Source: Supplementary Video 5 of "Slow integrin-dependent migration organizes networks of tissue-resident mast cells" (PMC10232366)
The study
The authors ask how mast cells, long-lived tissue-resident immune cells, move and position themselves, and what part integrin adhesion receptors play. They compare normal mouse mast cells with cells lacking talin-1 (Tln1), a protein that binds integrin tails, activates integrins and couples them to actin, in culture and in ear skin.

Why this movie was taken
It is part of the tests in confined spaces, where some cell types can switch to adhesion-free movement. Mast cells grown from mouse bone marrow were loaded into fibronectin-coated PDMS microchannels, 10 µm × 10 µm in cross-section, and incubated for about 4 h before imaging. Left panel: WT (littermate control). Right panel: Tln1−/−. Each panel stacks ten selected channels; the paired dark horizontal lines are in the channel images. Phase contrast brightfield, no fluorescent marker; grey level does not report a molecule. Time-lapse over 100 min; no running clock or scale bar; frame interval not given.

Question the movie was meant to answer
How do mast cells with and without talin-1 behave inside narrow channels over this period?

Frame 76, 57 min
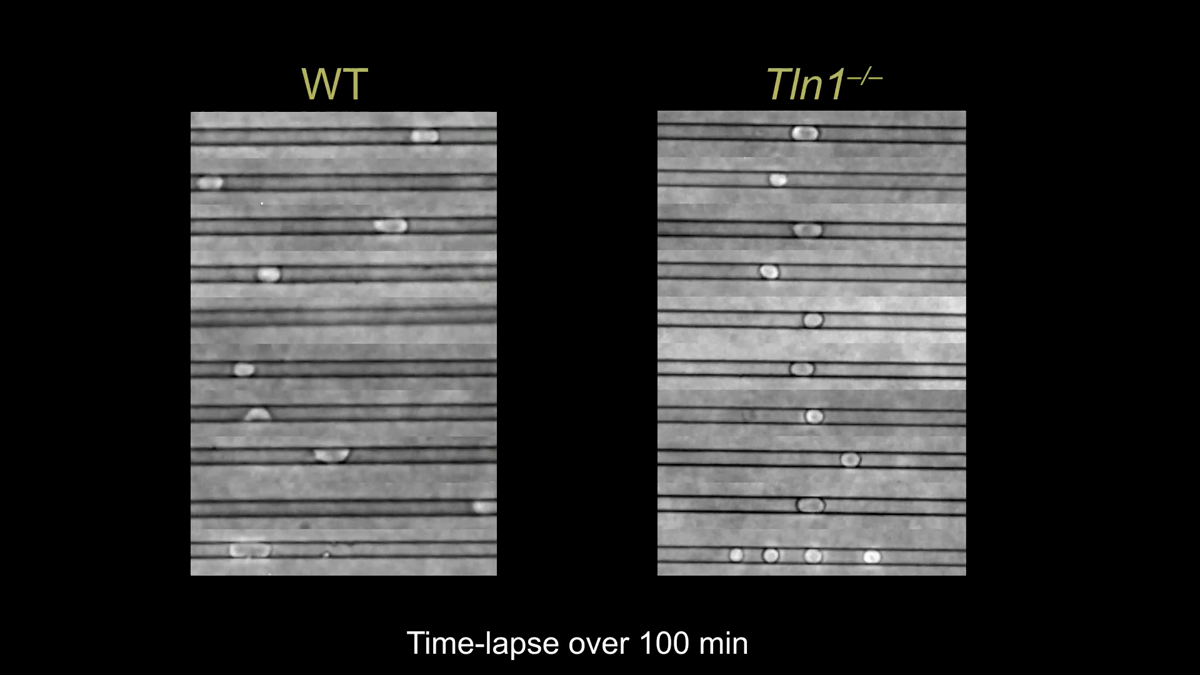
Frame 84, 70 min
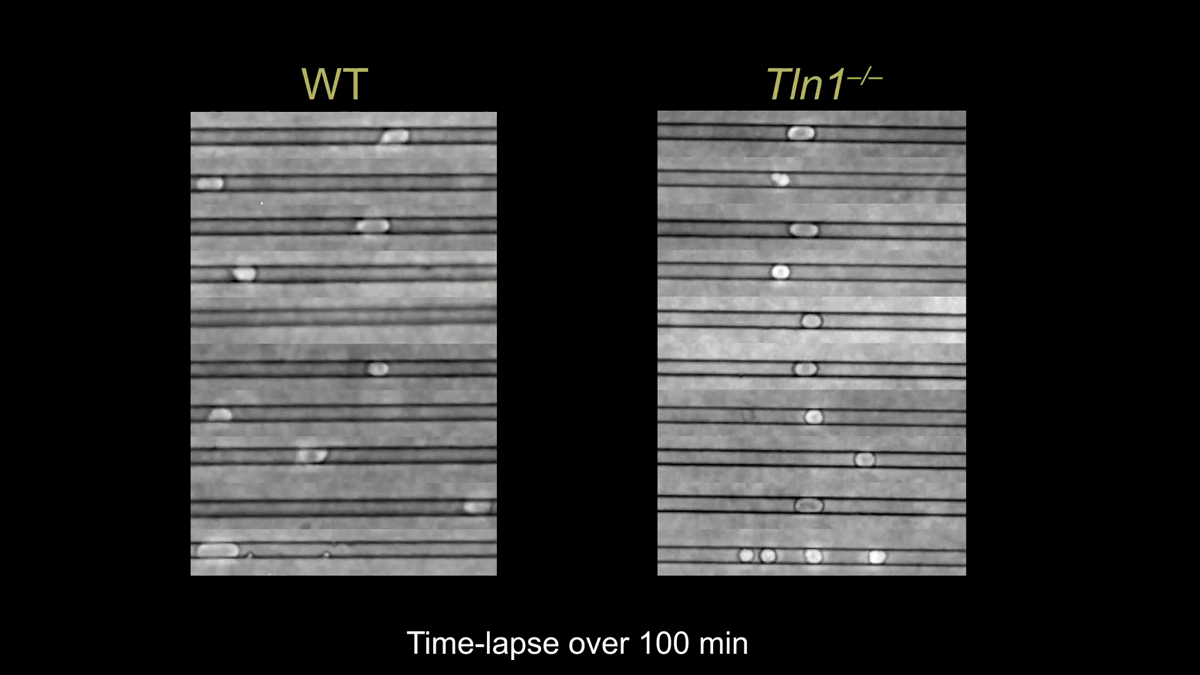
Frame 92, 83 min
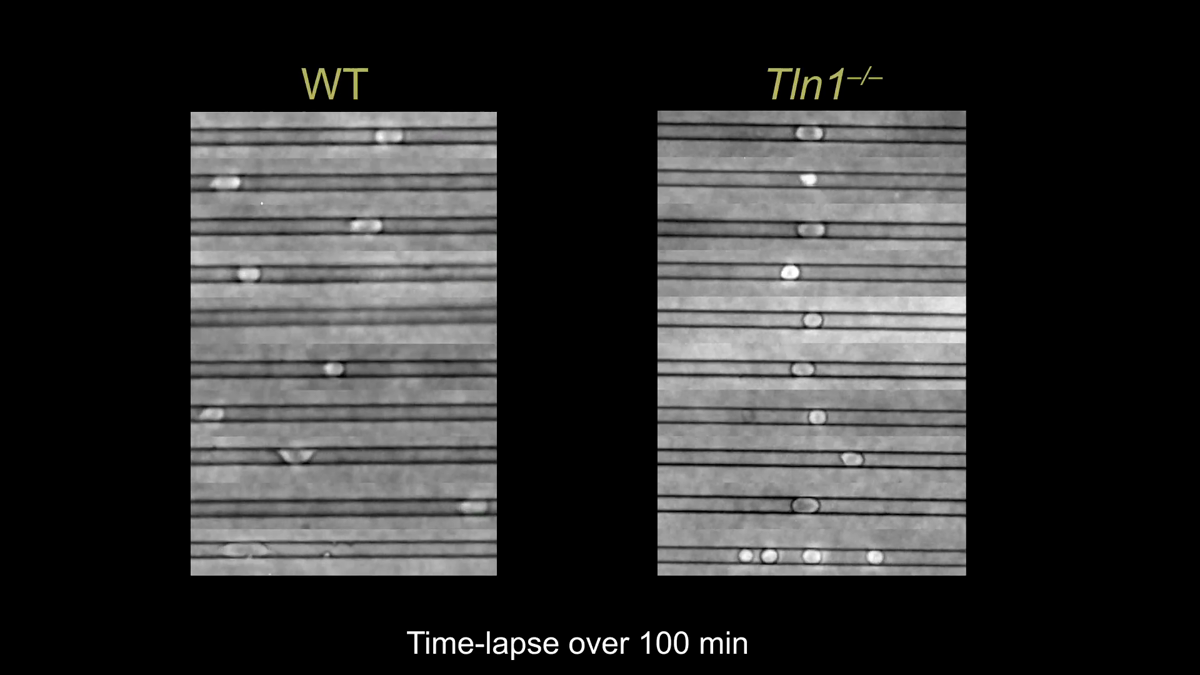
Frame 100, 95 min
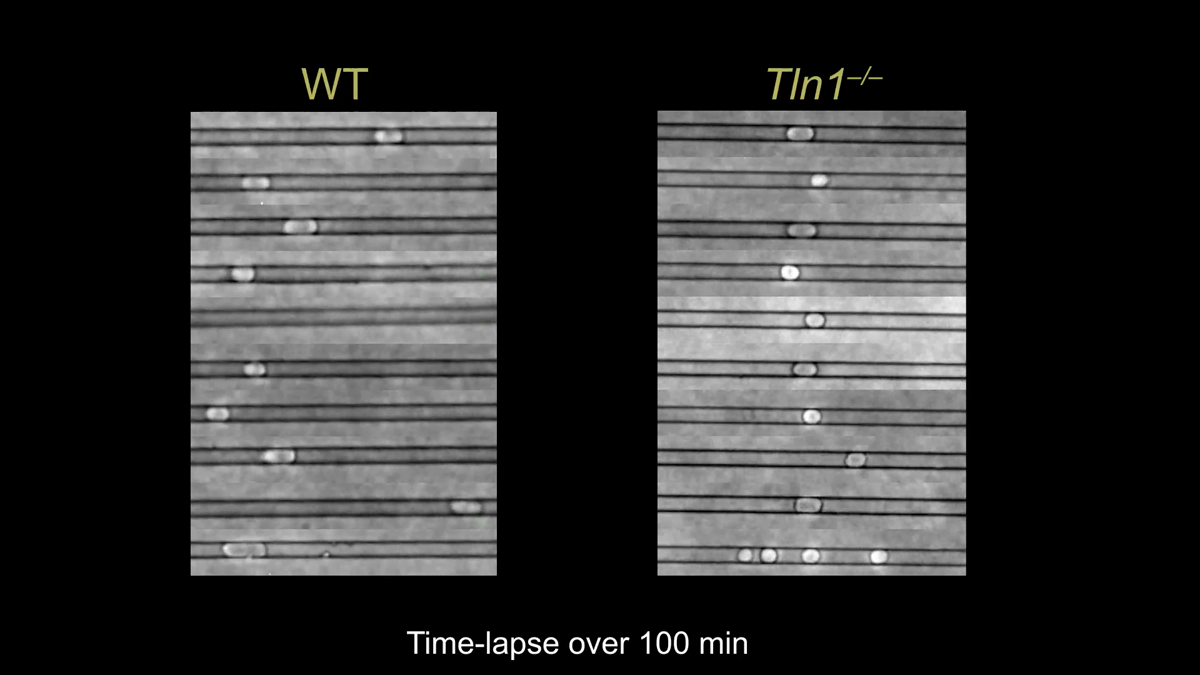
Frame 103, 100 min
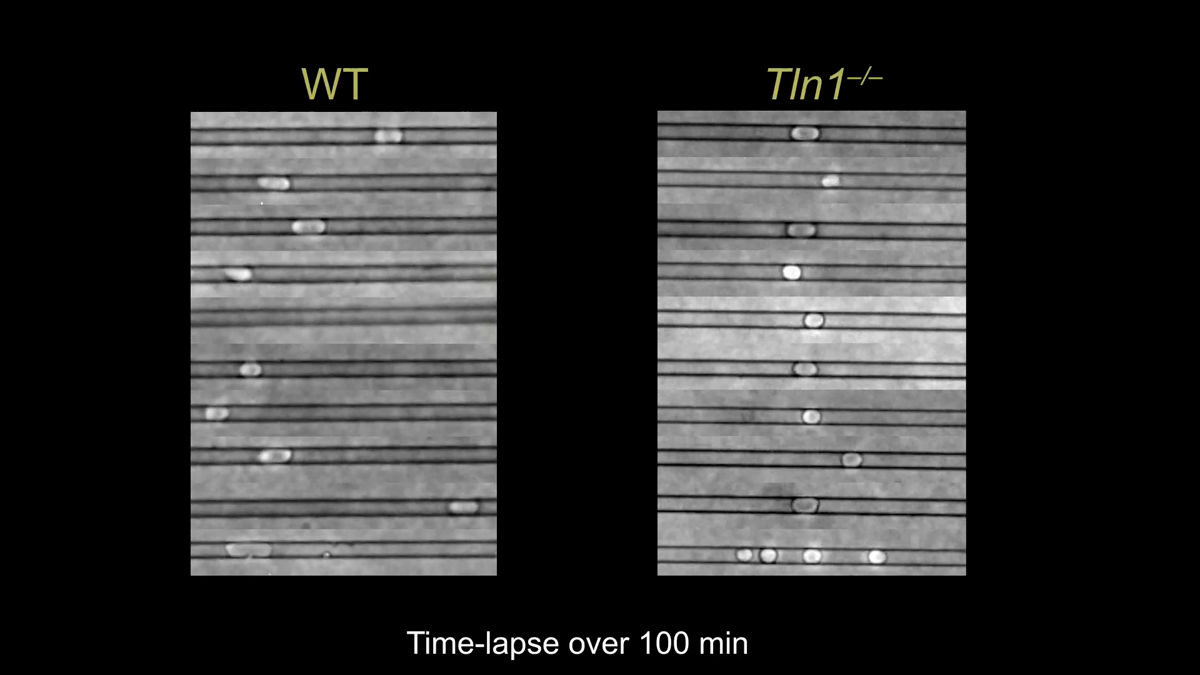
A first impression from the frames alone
A talin-1-null cell makes a sustained one-way run that begins as it becomes two-lobed. Seen: between about 68 and 100 min this cell covers roughly 30-35 µm (channel width taken as 10 µm), about 1 µm/min, with little backward slip. It is two-lobed at 70-73 min as the run starts. An earlier net forward phase (0-16 min) also contains lobed frames (8 and 14 min), and a lobed frame near 48 min coincides with a backward excursion. Net displacement between these episodes is small. Known: in other confined cells, blebs plus wall friction can drive integrin-independent movement. Inference: lobing may be linked to displacement in either direction, so a weak, intermittent talin-1-independent mode could exist. The notes treat lobing and drift as separate, and this link is based on one cell and a few episodes.

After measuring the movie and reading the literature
Talin-less mast cell's "run" may be chance
One of 13 tracked mast cells lacking talin-1 did shift about 34 micrometres along its channel after looking two-lobed, but its own random stepping gives a shift that large in about one trial in seven, and lobing did not predict movement, though one cell is too little to rule out a weak push.

The deciding experiments are missing: there are no beads, fixed cells, inhibitors or actin markers, so the cause of this movement is untested. The finding rests on 1 of 13 tracked talin-null cells.

Mast cells need talin-1 to grip their surroundings, and the paper says null cells stall in microchannels. The first reader saw one small null cell move one way after becoming two-lobed. The displacement is real: 34 µm over frames 83-103 by two tracking methods, with 0.3 µm background jitter. The coarse lobed shapes are visible too.

A persistent run is not shown. Randomising the direction of the cell's own steps gives a median best 20-frame shift of 28 µm and reaches the observed 37 µm in 14% of trials. A variance-ratio test finds persistence in 4 of 4 WT cells but not in this one. Lobing does not significantly predict its movement, nor that of the three other mobile null cells.

Several results count against a simple random walk. The reported window alone has t=3.0, though it was chosen after the fact. The whole track has t=2.26, and the four mobile cells together drift rightward with z=2.48. The excursion test has only 40% power for a run of this size. Weak flow or propulsion therefore remains possible.

Four of 13 null cells range over 20 µm; one reverses and one goes net left. One of them, in channel 4, stays smooth, so wandering does not need lobes. The other nine stay within 10 µm. I favour loosely held cells diffusing between the walls, which agrees with a rough Stokes-Einstein estimate. That is inference, and undirected active wriggling would look alike.

The clock is doubtful. Methods state 10 min intervals, and the companion movie runs at 10 min per frame. On the 100-min clock all 9 tracked WT cells exceed the plotted maximum in Fig. 1l; at 10 min per frame their mean is 0.54 µm/min against about 0.47 published. The fit is imperfect: 2 of 9 WT cells still exceed the maximum, and my null-cell speeds remain above those plotted. If 10 min is right, the run was about 0.17 µm/min.

The source paper already reports rare amoeboid-like null cells in Matrigel. Bleb-associated channel migration is known in melanoma. What would be new, a bleb-driven mode of talin-null mast cells in channels, is not supported by this one cell.

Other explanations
1. Slow fluid drift along the channel, about 18%. For: 3 of 4 mobile cells go net right, Stouffer z=2.48. Against: channel 8 reverses, channel 10 cell goes net left, step correlations 0.11 or less. Channels were probably filmed at different places, so local flow is not excluded; no tracer.
2. Weak bleb-driven, talin-1-independent movement, about 14%. For: lobes at frames 84-86 as the shift starts; drift t=2.26; lobed frames precede larger forward shifts on average (7.2 v 4.1 µm, p=0.12). Against: no significant link in 4 of 4 mobile cells tested; lobes at 69-70 accompany a backward excursion; round channel 4 cell also travels. Underpowered.
3. Active but undirected shape changes, about 8%: fits the random walk and tapered shapes of channel 8; cannot be separated from thermal motion here.
4. Residual talin, about 2%: faint knockout bands on blots, but WT-like persistence is absent.
5. Stage drift or display artefact, about 3%: background jitter SD 0.29 µm.
A dying cell with apoptotic blebs is compatible with several of these: it turns from grey ring to bright body at frames 40-43; no viability marker.

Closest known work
Nearest: PMC10232366 (source, opened). Same cells, channels and movie; reports stalling, and separately rare amoeboid-like Tln1-/- migrants in Matrigel. Left as new: only the possible excursion of 1 of 13 cells in a channel and its unproven link to lobing.
PMC8423822 (passages opened): melanoma cells in microchannels bleb and move faster with reduced adhesion. Same: channels, blebs, low adhesion. Differs: other cell type, clear migration, no talin loss.
PMC4328143 (passages opened): confined zebrafish progenitors with stable blebs move at about 17 µm/min on adhesive and non-adhesive surfaces. Differs: far faster, persistent over about 10 min.
PMC12019219 and PMC4522647 (abstracts only): adhesion-independent or leader-bleb movement under confinement. Seven searches on migration or blebs and one on hindered diffusion found no paper on bleb-driven Tln1-/- mast cells in channels.

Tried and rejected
Trackers in checks merged halos or lost grey cells; Tln1-/- results use a check and WT speeds a check (WT5, 6 and 9 only while in view; the WT10 cell not tracked). The WT persistence controls in a check still use a check tracks. The solidity-displacement correlation of -0.4 to -0.5 in a check was rejected: it came from mis-segmented first frames. Spliced frames, stage jitter and common drift among mobile cells' steps were tested and rejected. Cell size as sole predictor of mobility was rejected. 'Artefact' was my earlier label; withdrawn, because the displacement is genuine and only the run-lobing claim fails.

